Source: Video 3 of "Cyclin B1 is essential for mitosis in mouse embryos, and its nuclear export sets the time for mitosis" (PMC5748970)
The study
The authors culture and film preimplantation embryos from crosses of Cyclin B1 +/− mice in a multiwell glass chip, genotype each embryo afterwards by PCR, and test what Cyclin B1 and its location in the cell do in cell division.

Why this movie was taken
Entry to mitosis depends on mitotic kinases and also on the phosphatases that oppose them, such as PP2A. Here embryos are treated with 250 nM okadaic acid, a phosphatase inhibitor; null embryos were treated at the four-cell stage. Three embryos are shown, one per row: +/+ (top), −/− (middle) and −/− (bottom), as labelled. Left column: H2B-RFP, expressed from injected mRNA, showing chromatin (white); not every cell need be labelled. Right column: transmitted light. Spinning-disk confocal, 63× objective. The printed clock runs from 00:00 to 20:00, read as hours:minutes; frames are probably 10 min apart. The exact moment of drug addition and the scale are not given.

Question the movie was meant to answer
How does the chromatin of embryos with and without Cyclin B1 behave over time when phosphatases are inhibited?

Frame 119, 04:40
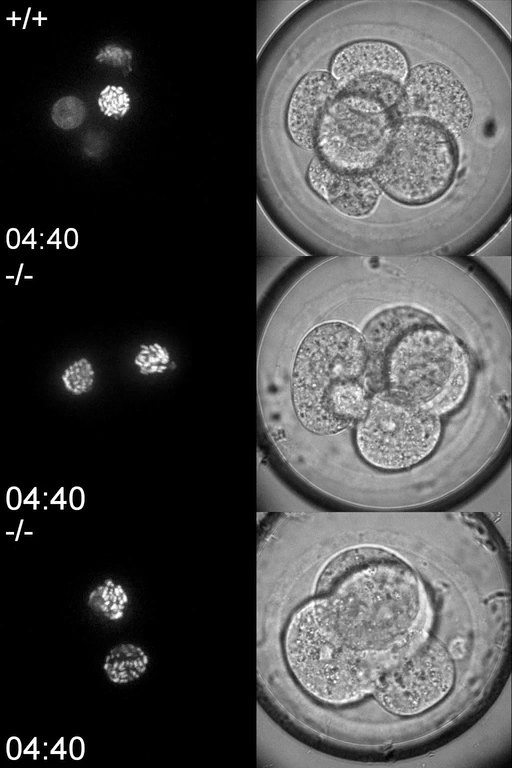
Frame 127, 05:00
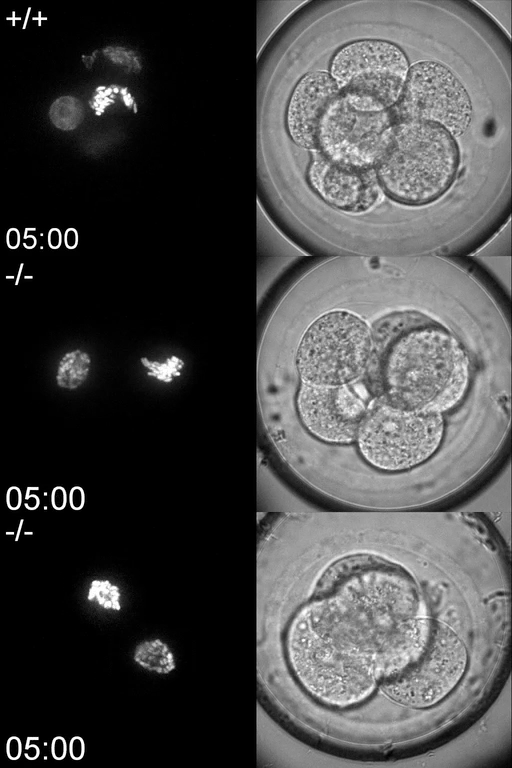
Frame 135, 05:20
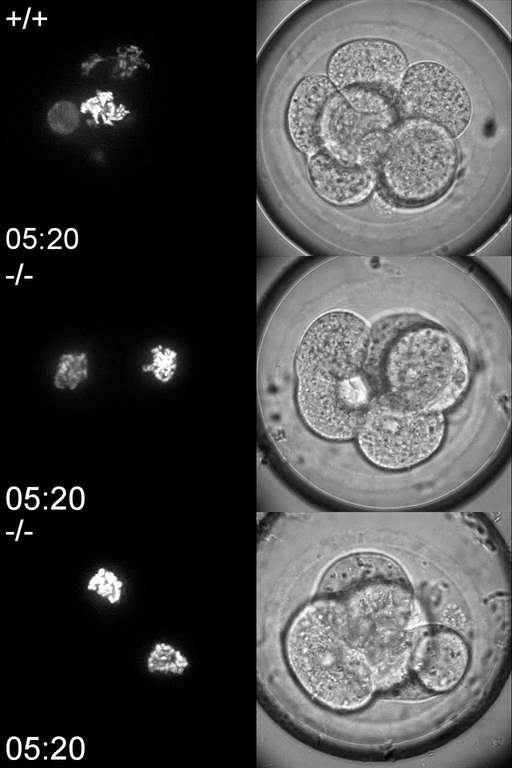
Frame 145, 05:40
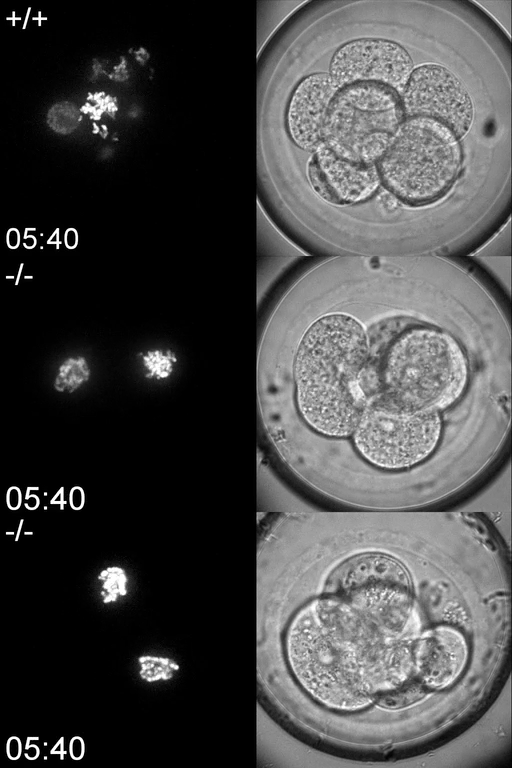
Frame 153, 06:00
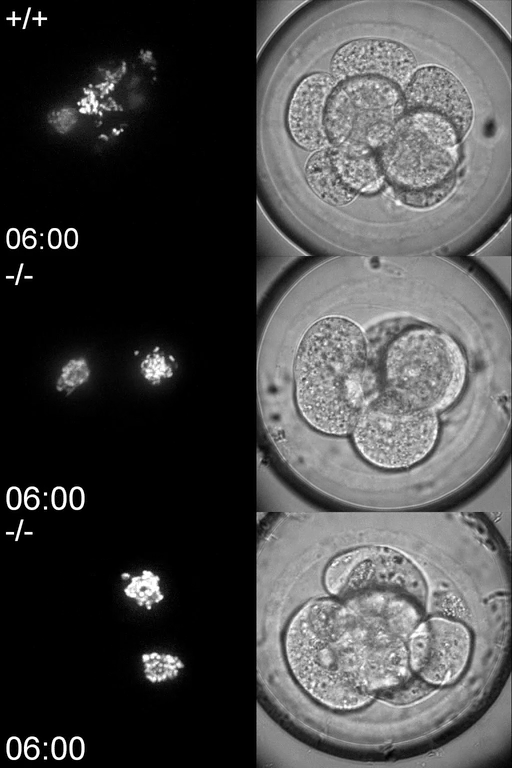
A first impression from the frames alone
First loss of the round nuclear outline falls within about 30 minutes across embryos that differ in genotype and stage. Frames show: the first sets lose their round arrangement at about 04:30 in the +/+ and middle null embryos and 04:40 in the lower null, although the lower null began condensing one to two hours earlier and the +/+ embryo has smaller, more numerous cells. Later sets follow up to 06:00. Inference: drug build-up may set the time of collapse for all cells, whereas the start of condensation depends on each cell's state. If so, the apparently longer null prophase partly reflects an early start (perhaps a G2-stalled cell) ending at a shared drug threshold, rather than slow progress without Cyclin B1. With three embryos and an unknown drug-addition time, coincidence is possible.

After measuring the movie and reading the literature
Nuclei in three embryos collapse nearly together
In three mouse embryos given a phosphatase-blocking drug, six of seven measured nuclei, with or without Cyclin B1, began to draw their chromosomes together within 20 minutes of each other about four and a half hours after the drug went in, although they had started condensing at very different times; the seventh nucleus was 70 minutes later, and whether the drug sets the time is untested.

The deciding tests, staggered drug addition and a phosphatase reporter in more embryos, cannot be run from this movie. What follows is timing in seven nuclei of three embryos; its cause is untested.

Okadaic acid blocks phosphatases that undo mitotic phosphorylation. The first reader noticed that embryos with and without Cyclin B1 lost their round nuclear outline at nearly the same clock time. That holds. Scoring collapse as a lasting fall of chromatin area below 85% of its own interphase value, first collapses are at 04:30 (+/+), 04:30 (middle null) and 04:40 (lower null), and six of seven nuclei lie between 04:30 and 04:50 (images). The same six began condensing over 90 minutes, with no detectable correlation with collapse. The seventh, a +/+ nucleus, collapsed at 06:00, soon after it visibly began.

The agreement depends on the threshold. At 80-90% of starting area the six span 20-30 minutes; at 75% and 70% they span 80-90, because some sets contract slowly. The start is shared, not the completion.

The supplement gives the missing fact: drug was added during the first time point, so collapse starts about 4.5 hours later. In the Wee1-inhibitor movie eight nuclei collapse from about 00:20 to 02:20, with firsts about 40 minutes apart across embryos. Those cells respond faster and, over all nuclei, less uniformly; but their firsts are not far apart, which weakens the contrast.

Other evidence goes against a strict shared threshold. In Video 4 two null cells lose the nuclear shadow at about 05:40 and 06:10-06:30, and in Video 5 at about 01:40, although their clock zero is not stated. Loosening of the blastomeres comes at different times in the three embryos. Chance agreement of three firsts within 10 minutes is about 1-5% for spreads of 2-4 hours, and within 30 minutes 6-21%, for a comparison chosen after looking.

The long null prophase (60-110 minutes in four null nuclei, 10-20 in two +/+ nuclei) can be an early start or slow progress without Cyclin B1. Undrugged nulls partly condense (Fig. 1C), but the +/+ embryo is at another stage, and this movie cannot separate the two.

Fig. S2B prints these frames without commenting on common timing. That envelope breakdown needs its own kinase-phosphatase shift is known from human cells lacking B cyclins (PMC7265243), and staged condensation with time in a phosphatase inhibitor is known (PMC13675386). Only the measured near-coincidence is left as new. I judge it real but small-sample, most likely a slow drug response shaped by cell state, with a sizeable share for chance.

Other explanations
A. Strict shared drug threshold independent of condensation start (the reader's reading), about 20%. For: 6 of 7 within 20 min; no detectable correlation with start. Against: +/+ left, threshold sensitivity, Video 4, staggered decompaction.
B. Coincidence, about 27%. If firsts were uniform over 2, 3, 4 or 6 h, all three within 10 min has probability 0.046, 0.021, 0.012 or 0.005, and within 30 min 0.21, 0.10, 0.06 or 0.03. The Wee1 movie's firsts are also only about 40 min apart, so agreement to this order is less unusual than it looks. The paper notes divisions vary by up to several hours within a litter. The statistic was chosen after seeing the data and cells within an embryo are clonal relatives.
C. Slow progress without Cyclin B1, rather than an early start, for the long null prophase; compatible with any of the others. For: lag 60-110 min in 4 of 4 null nuclei against 10-20 in 2 scored +/+ nuclei. The reported incomplete condensation in undrugged nulls (5 of 6 embryos, Fig. 1C) equally supports an early drug-independent start. Not separable: +/+ is one embryo at a later stage.
D. Authors aligned the movies in time: about 3%; the legend says drug was added at the first time point and the three clocks run together.

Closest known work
Nearest for the biology, PMC7265243 (passages opened): human cells without B cyclins enter mitosis through Greatwall/PP2A-B55; NEBD is the final barrier needing a decisive Cdk1/PP2A shift, and cells stall in a prophase-like state when both arms are removed. Same: condensation and NEBD are separable steps. Differs: degron in human cells, no drug-time synchrony.
PMC13675386 (passages opened): calyculin A on G2-blocked chicken cells gives rim condensation at 15 min and 80% without envelope at 60 min. Same: staged response with time in a phosphatase inhibitor. Differs: other inhibitor, much faster, one cell line. It cites Dyban et al. 1993 (not opened), whose title says OA induces premature chromosome condensation reflecting cell-cycle progression in one-cell mouse embryos.
PMC5748970 (opened): same movie, synchrony not discussed.
PMC10943098 (abstract only): FAM122A inhibition of PP2A-B55 as a mitotic trigger.
Left as new: only the measured near-coincidence of collapse start in 6 of 7 nuclei of three embryos.

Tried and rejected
First segmentation and tracking merged neighbouring +/+ nuclei; replaced by neighbour-limited tracking. Circularity was rejected as a collapse measure because rough condensing outlines lower it while chromatin is still expanded (lower null upper, 04:20). An automated EB3 nuclear/cytoplasmic ratio for Video 4 failed to lock on the nucleus, so Videos 4 and 5 are read by eye. My first by-eye Video 7 firsts (00:20, 01:00, 01:20) were replaced by measured ones, which weakens the contrast. Eight searches found no paper timing collapse in this way.

